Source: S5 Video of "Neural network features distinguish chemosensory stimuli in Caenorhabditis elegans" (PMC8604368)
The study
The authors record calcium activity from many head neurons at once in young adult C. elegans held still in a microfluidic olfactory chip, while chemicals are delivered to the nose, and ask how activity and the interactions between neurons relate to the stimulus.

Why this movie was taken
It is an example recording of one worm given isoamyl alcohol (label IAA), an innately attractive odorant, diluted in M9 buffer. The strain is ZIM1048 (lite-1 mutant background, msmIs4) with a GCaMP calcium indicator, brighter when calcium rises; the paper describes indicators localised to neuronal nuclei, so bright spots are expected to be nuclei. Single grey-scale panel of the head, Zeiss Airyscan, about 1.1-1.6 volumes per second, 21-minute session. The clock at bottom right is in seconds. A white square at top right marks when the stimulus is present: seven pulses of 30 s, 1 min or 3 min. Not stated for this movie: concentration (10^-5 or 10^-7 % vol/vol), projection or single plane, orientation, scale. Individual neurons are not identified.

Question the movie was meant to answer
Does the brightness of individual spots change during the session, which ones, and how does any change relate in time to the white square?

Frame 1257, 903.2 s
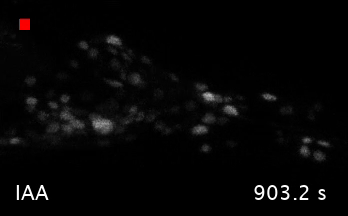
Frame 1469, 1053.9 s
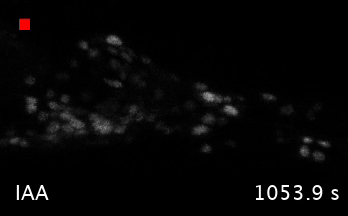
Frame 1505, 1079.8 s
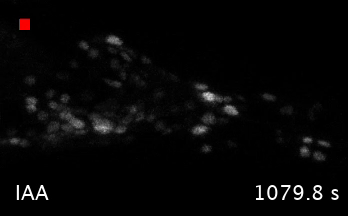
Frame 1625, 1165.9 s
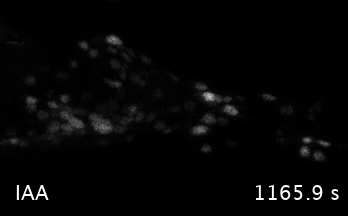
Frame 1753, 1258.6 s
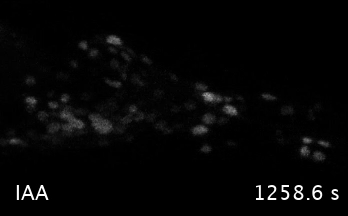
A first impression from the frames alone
Network bouts start at nearly the same late time in both 3-min odour pulses, once the odour-on cell has adapted. Seen: in the first 3-min pulse (on at about 60 s) the group returns from about 205-209 s, roughly 145 s after onset. In the last one (on at about 900 s) it climbs from 1040-1053 s, roughly 140-150 s after onset. Both bouts sag or pause while odour is still on (about 231 s and 1062 s), restart before or around removal and outlast it. Single-cell flashes precede both (125-168 s and 1025-1032 s). The clean odour-on nucleus is near baseline by then in the last pulse. Inference: sustained odour may hold the reversal-like network off until sensory drive adapts, so the delay would read out adaptation rather than a stimulus edge. The notes called these bouts spontaneous because no marker edge was near. There are only two pulses, so chance is a real alternative.

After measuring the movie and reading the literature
Neuron bursts recur after long pulses; cause untested
In one worm given isoamyl alcohol, two of three large bursts of head-neuron activity began late in the two long odour pulses, but none of four worms given other chemicals shared that delay in both pulses, and the idea that the network waits for the smell response to adapt is not supported.

Untested first: no buffer-only movie, second isoamyl alcohol worm, adaptation mutant or cell identities were available, so no cause is established.

The activity is real. In this worm 14-17 nuclei switch on together in three long bouts, with negligible drift. Two of the three begin late in a 3-min pulse and outlast it. The third, left out of the reader's comparison, begins just after a 1-min pulse.

The match is looser than claimed. One edge nucleus gives 149 and 144 s, but the group gives 149 and 170 s. The 1041-1058 s rise is a partial event that collapses before the group starts; a similar event at 164-171 s in the first pulse was not counted.

Adaptation release is not supported. The odour-on nucleus decays in 6-14 s in 7 of 7 pulses, far faster than the wait, and was still above its off level before the first bout. Of 12 bout starts in four movies, 4 fall late in a stimulus, where about 3 are expected, and 7 occur without stimulus. Four of five ongoing bouts carried on through a new onset. Two measurements lean the reader's way: only 1 of 12 starts fell within 40 s of onset (2.8 expected, p=0.19), and one benzaldehyde bout faded at an onset. Neither is decisive.

None of the four other worms shares the 145-170 s delay in both long pulses. Spontaneous switching of a command-like network, as described in immobilised worms (PMC13690342), remains my narrow favourite at about 50%. The command label is inferred.

One result goes against plain chance. In 4 of 5 worms, starts repeat within 25 s relative to the two long pulses, each worm at its own delay. Shuffling bouts gives a pooled p of 0.008, or 0.010 without this worm; counting only starts inside pulses it is 0.22. The windows and groups were chosen after seeing the data, 2-nonanone does not fit, and each worm had another chemical. Still, it agrees with command clusters tuned to changes tens of seconds earlier (PMC13661047). I give a worm-specific influence of stimulus history about 40%, and the repeat being a genuine new case about 30%.

The paper says S7 Fig plots this worm's traces; that panel would not open. Its summary figures use short windows around switches and do not time bouts within pulses. The authors' buffer recordings could decide.

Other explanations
1. Stimulus history biases the network at a delay specific to worm or chemical: about 40%. For: 4 of 5 worms, pooled p above; among the coarse lags printed (200-960 s in 40-s steps) 840 s, the spacing of the two pulses, has the most worms, though 360 s has 3. PMC13661047 finds AVA/RME clusters tuned to changes tens of seconds earlier. Against: post hoc windows and clusters; each worm saw another chemical; 0 of 5 worms significant at 0.03 alone; restricting to starts inside the pulses gives p=0.22.
2. Odour holds the network off until sensory drive adapts (the reader's idea): about 5%. For: 0 of 3 starts here, and 1 of 12 in four movies, fall within 40 s of onset (2.8 expected, p=0.19); one benzaldehyde bout fades after the 420 s onset (0.89 to 0.24). Against: 4 of 5 bouts under way at an odour onset continue undiminished or nearly so, including the 780 s one here, whose restart began by the first marked frame, before the odour-on nucleus rose; decay is over ten times faster than the delay; drive was still above baseline before bout 1; 7 of 12 starts occur with no stimulus; no bout at 285-420 s despite no odour.
3. Imaging artefact: under 3%. Reference spots show slow decline and no step.

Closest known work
PMC13661047 (passages opened): nearest. A later study that cites this paper as its own earlier work; named AVA and RME clusters are driven by bacterial changes tens of seconds earlier, sensory cells within 15 s. Same: slow, delayed command-network link to stimulus. Differs: bacteria, not one odorant; no repeat of bout starts at a worm-specific delay of up to minutes. That repeat is all that is left as new.
PMC13690342 (passages opened): immobilised worms, identified AVA, AVE, RIM, AIB; 3-4 spontaneous transitions per 12 min, no obvious relation to 1-octanol on or off. Same kind of bout; 30-s pulses of another odour.
PMC13370458 (passages opened): freely moving worms leave isoamyl alcohol after arrival; mutants of egl-4, which promotes adaptation, leave more. This argues against simple adaptation; behaviour only.
PMC6894930 (abstract only): AIA responses need combined sensory input; not command bouts.

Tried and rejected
Drift or bleaching as cause. Flashes as predictors (several with no bout). ROI (67,128) for the neighbouring partner followed another cell; replaced by (78,124). Late-pulse start in both long pulses as a general rule: 0 of 4 other movies. Excess of late-odour starts: 4 of 12 against 2.95 expected. Fresh odour stops the group: 1 of 5 ongoing bouts. My own first conclusion of simple coincidence was weakened by checks. S7 panel E could not be opened.

